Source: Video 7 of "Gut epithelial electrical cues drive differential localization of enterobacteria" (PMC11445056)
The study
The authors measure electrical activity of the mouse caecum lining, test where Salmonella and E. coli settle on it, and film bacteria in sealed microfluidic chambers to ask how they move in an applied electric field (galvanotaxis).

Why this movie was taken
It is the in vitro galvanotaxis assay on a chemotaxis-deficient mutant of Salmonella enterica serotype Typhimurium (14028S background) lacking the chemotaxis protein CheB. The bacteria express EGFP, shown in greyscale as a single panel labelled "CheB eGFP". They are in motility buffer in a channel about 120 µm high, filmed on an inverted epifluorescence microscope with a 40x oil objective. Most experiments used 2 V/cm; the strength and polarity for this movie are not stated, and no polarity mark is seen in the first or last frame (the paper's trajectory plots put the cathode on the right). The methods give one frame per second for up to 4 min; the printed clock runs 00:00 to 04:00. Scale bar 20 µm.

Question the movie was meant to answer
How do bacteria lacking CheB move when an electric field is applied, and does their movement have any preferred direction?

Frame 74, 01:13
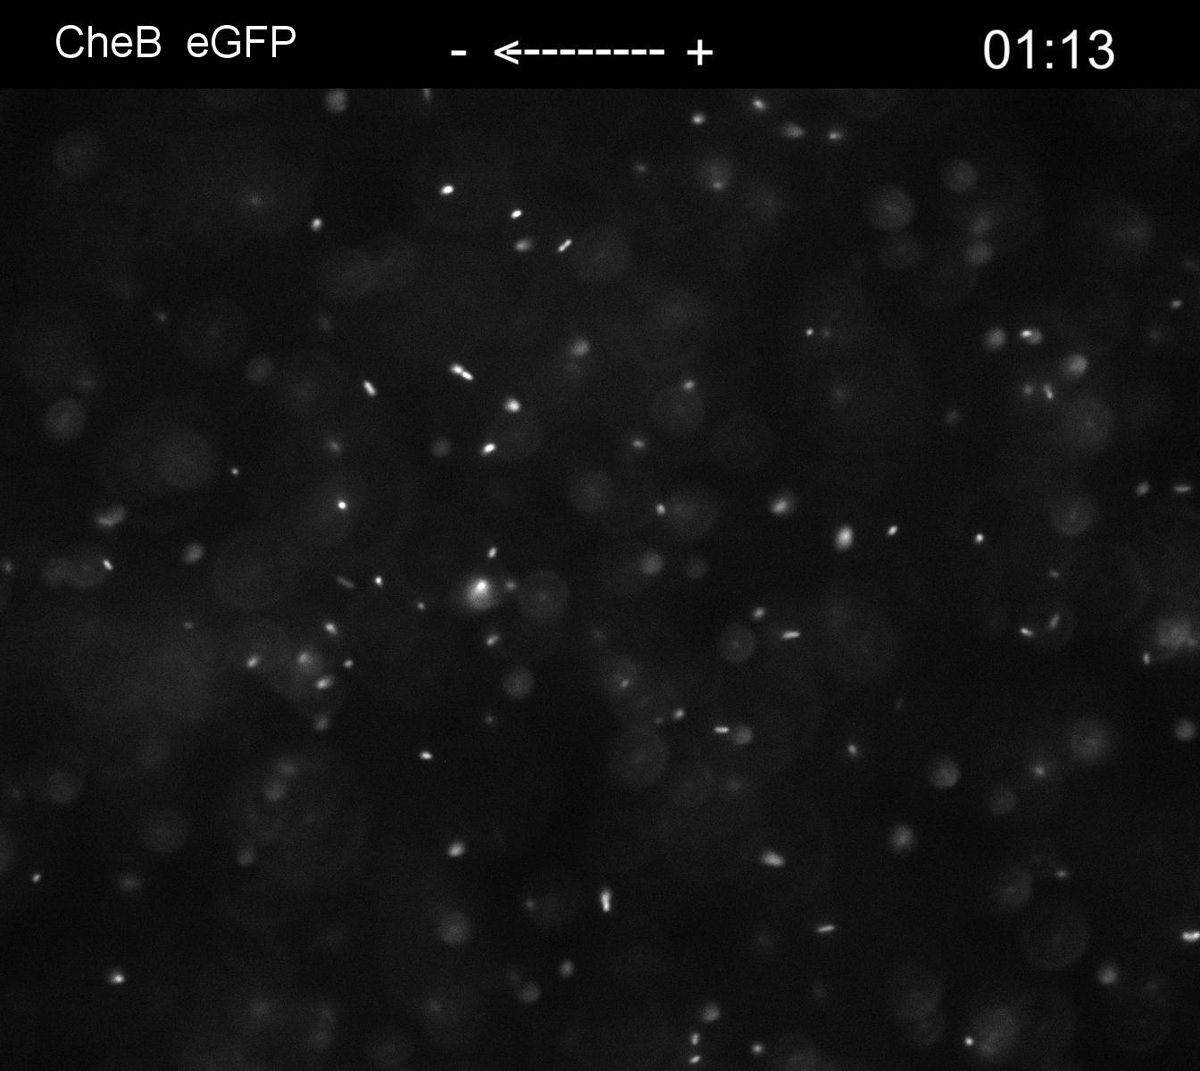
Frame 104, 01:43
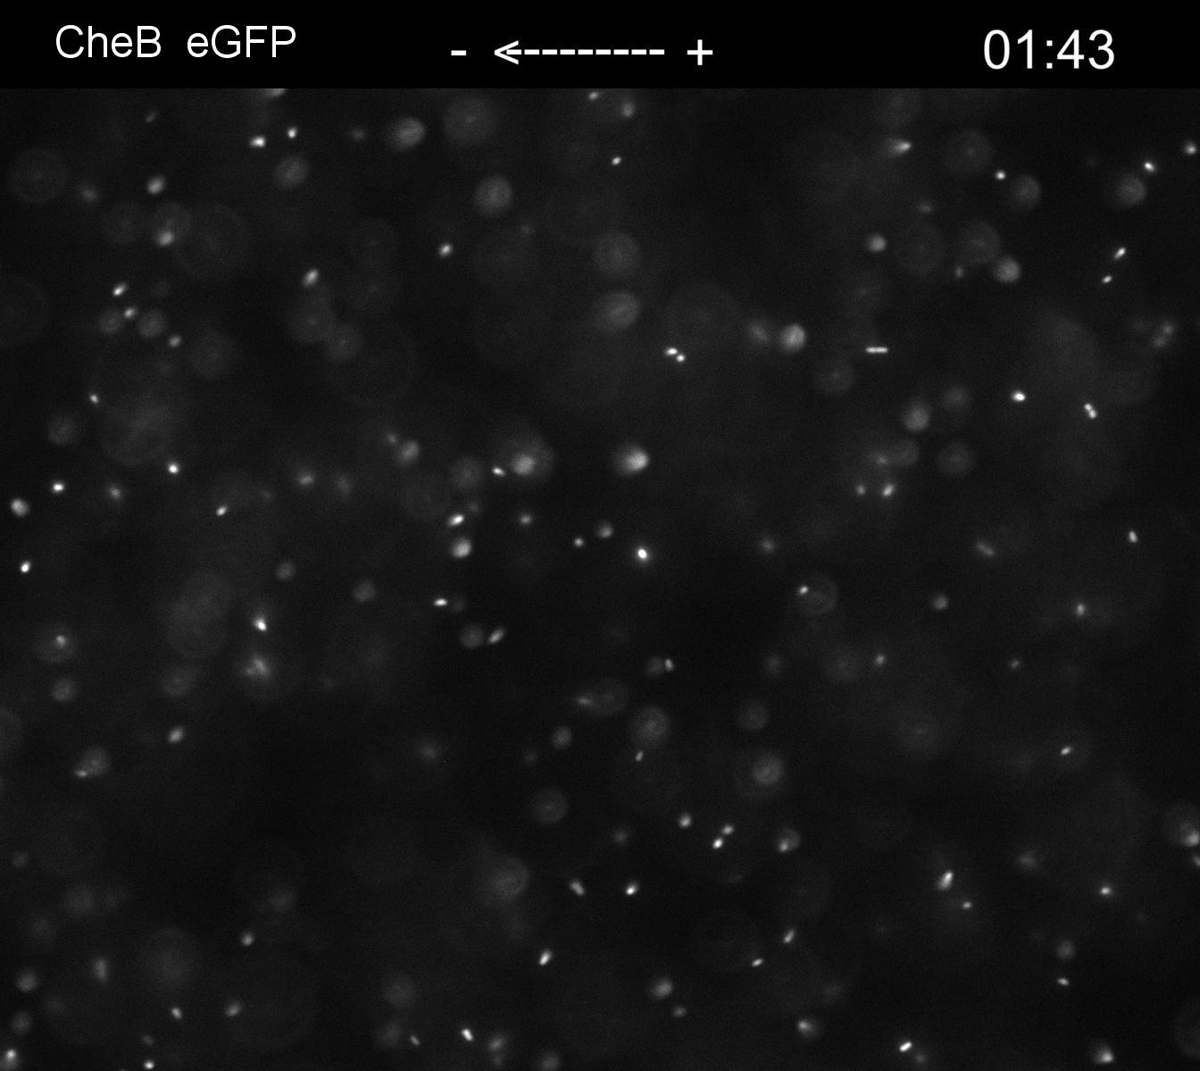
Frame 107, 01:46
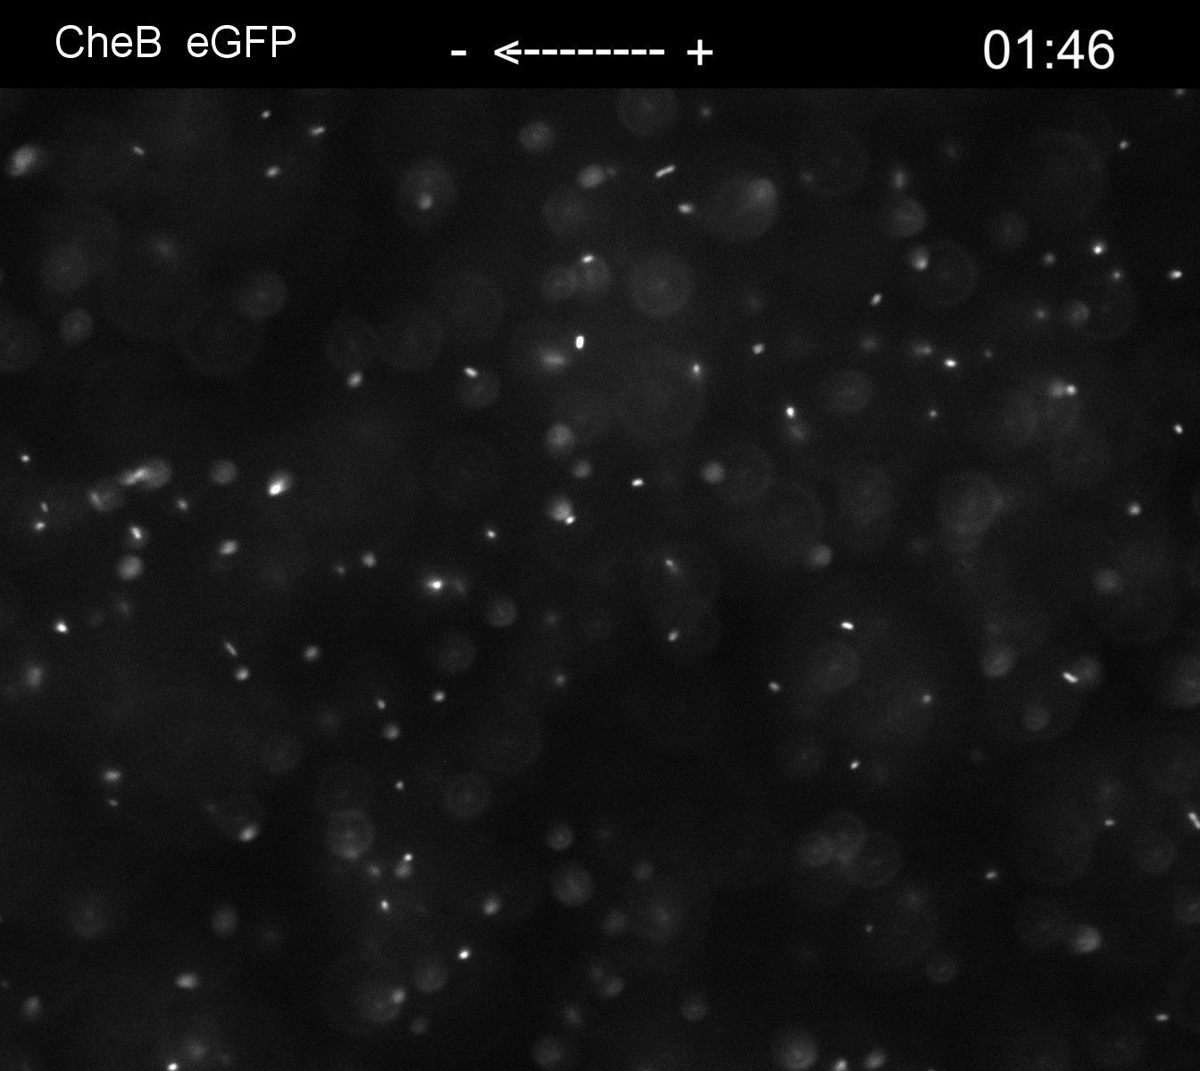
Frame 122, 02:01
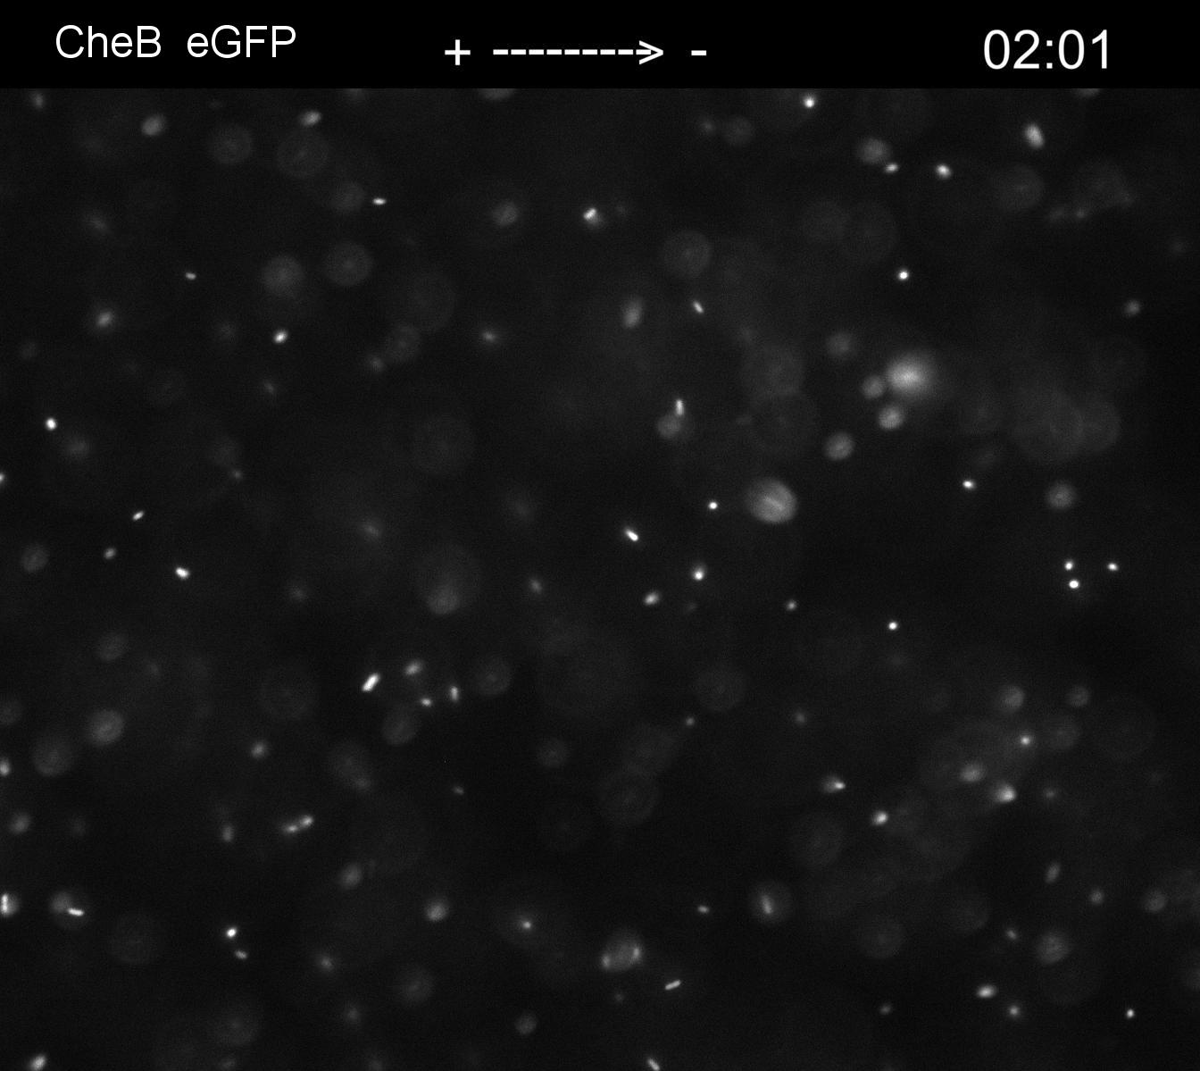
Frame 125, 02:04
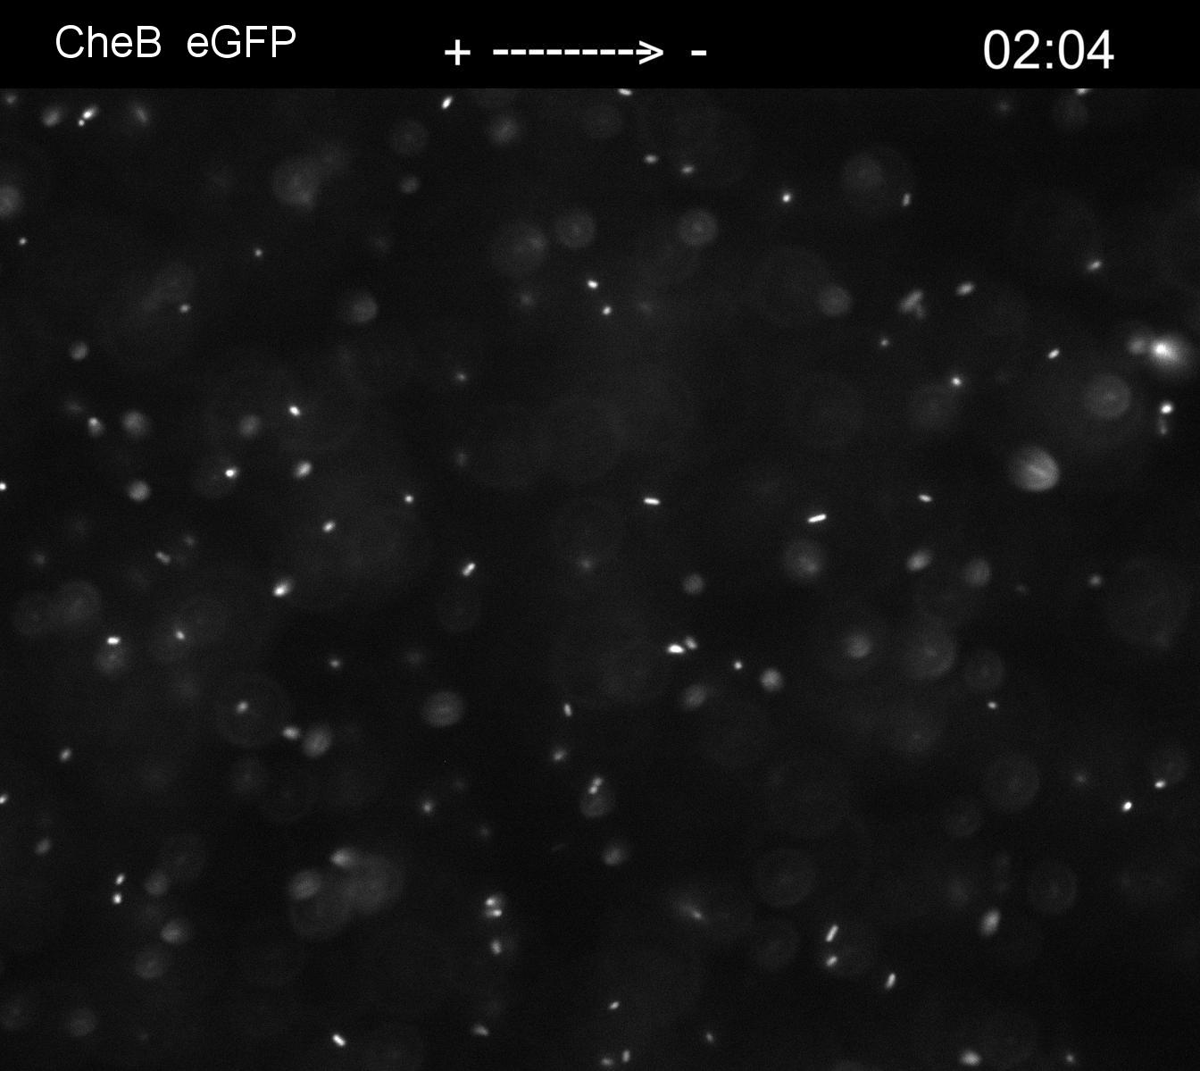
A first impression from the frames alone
Genetically identical cells have lasting speeds that differ nearly twofold. Frames: speeds span about 8 to 15 µm/s. Two rods almost touching at 01:43 separate because one moves about 1.6 times as fast. Fast cells stay fast and slow cells slow after polarity reverses. Sharp cells near one plane span almost the whole range. Inference: a stable cell property such as surface charge, LPS or capsule state, flagellar number or size may set net drift, so the field could sort phenotypic variants. Unresolved depth differences in flow remain an alternative.

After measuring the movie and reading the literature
Equally sharp drifting Salmonella show two speeds
In one movie of Salmonella drifting in an electric field, 180 of 284 sharp-looking cell tracks moved at about 9 µm/s and 82 at about 13 µm/s, but whether this is a difference between cells or a hidden difference in depth was not directly tested.

Two tests this finding needs are missing. No cell's depth could be measured, and persistence of fast cells through the reversal could not be shown: of 14 tracks matched across it, 10 of 11 slow ones stayed slow, but the only fast one did not stay fast.

What is seen is still worth noting. Tracks spread over about 7 to 15 µm/s, over four times the step noise, and hold their speed within a track (r about 0.97). A tracker forced to look the wrong way finds almost nothing. Neighbours overtake each other at 1.35 to 1.71 times the speed, though several of those pairs differ in focus.

Among sharp tracks the spread is not smooth. Of 284, 180 lie in a slow mode near 9 µm/s, 82 in a fast mode near 13 and 22 between. Both modes occur in both polarities, in the same parts of the field, and after position trends are removed. Of 147 tracks classifiable in both halves none switched, over the few seconds they were followed. Strongly ringed tracks are faster overall, so depth also matters.

The cause is inferred. Sheared electroosmotic flow would explain the depth effect; beads in the paper's own movie drift slowly toward the labelled cathode, but those beads do not show shear, and flow was not measured here. A single speed-depth curve with one focal plane should not give two modes at one focus, so I favour two cell classes, at about 0.5, against depth alone at 0.35.

Several results pull the other way. The two-mode fit is weak leftward at the strictest focus (BIC gain 2.6), fails at intermediate blur, and wins in only 2 of 4 ringed bins. Fast sharp tracks are slightly wider (p=0.043), which a small depth difference would give. Their greater jitter is significant in one polarity only. The wild-type movie shows one broad peak.

The trait behind the classes, if they are real, is untested: brightness, length and tilt do not differ. Bistable flagella in this species are known (PMC4173784). The source paper plots a near-twofold spread for wild type (Fig. 5e) and reports direction only for the mutant. What is left as new is two speed modes in one movie of one culture. Three-dimensional tracking with beads in the same chamber, repeated reversals and flagellar and live/dead stains would decide.

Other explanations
(a) Depth and shear alone: about 0.35. For: defocused tracks are faster; persistence is equally expected from a fixed depth; fast sharp tracks are slightly wider. Against: two modes in 284 sharp tracks. The weak prediction of speed from image profile (R2 0.07-0.21) is not strong evidence against depth, because blur does not give its sign. (b) A continuous spread of charge, LPS or flagella, as the reader proposed: about 0.15; the dip in sharp tracks speaks against it, the single mode at intermediate blur does not. (c) If two classes are real: flagellated or motile against not, live against dead, LPS variants, or a contaminating strain; not separated. GFP brightness, length and tilt do not differ. Jitter is greater in fast tracks pooled (acx 0.72 against 0.59, p=0.004; acy p=0.01), significant rightward (p=0.007, 0.01) but not leftward (p=0.13, 0.23), and confounded by focus. With the field off, 4 fast and 10 slow tracks: step p=0.004, msd p=0.054; too few. (d) Tracking error: rejected by wrong-sign control. (e) Image position or time: no x, y or time difference between classes.

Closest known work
PMC4173784 (opened, selected passages): bistable flagellar genes give coexisting motile and non-motile S. Typhimurium. Same species and two-class structure; no electric field in the passages read, and no flagella were measured here. PMC11445056 (source, opened): same assay, wild-type speed spread plotted. Abstract openings only: PMC5930307, PMC8546535 (flagellar heterogeneity), PMC4652898, PMC7708049 (phase-variable O-antigen loci). Left as new: two drift-speed modes among focus-selected tracks of one cheB culture in one movie. Seven open-access word searches found no such report; that is a limited search.

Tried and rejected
First tracker had more false links (119 against 8 of 5 or more frames, leftward) and a misleadingly narrow sharp-cell speed from n=10; replaced in a check. Unsigned sharpness index: rho only -0.13 to -0.18 with speed. Speed from image profile: R2 0.07-0.21. Change in speed against change in focus within tracks: no relation, so no support for shear within a track. Whole-frame reversal echo about frame 120: clear for 1-3 s, then decays. Beads: free sharp ones spread only about 0.09 µm/s SD in the leftward phase, with no clear speed-blur trend rightward (rho 0.05), so the beads do not show the shear. Field-off linking: 19 matches, too few. A check returned nothing; a check stopped on a formatting error after its main results.

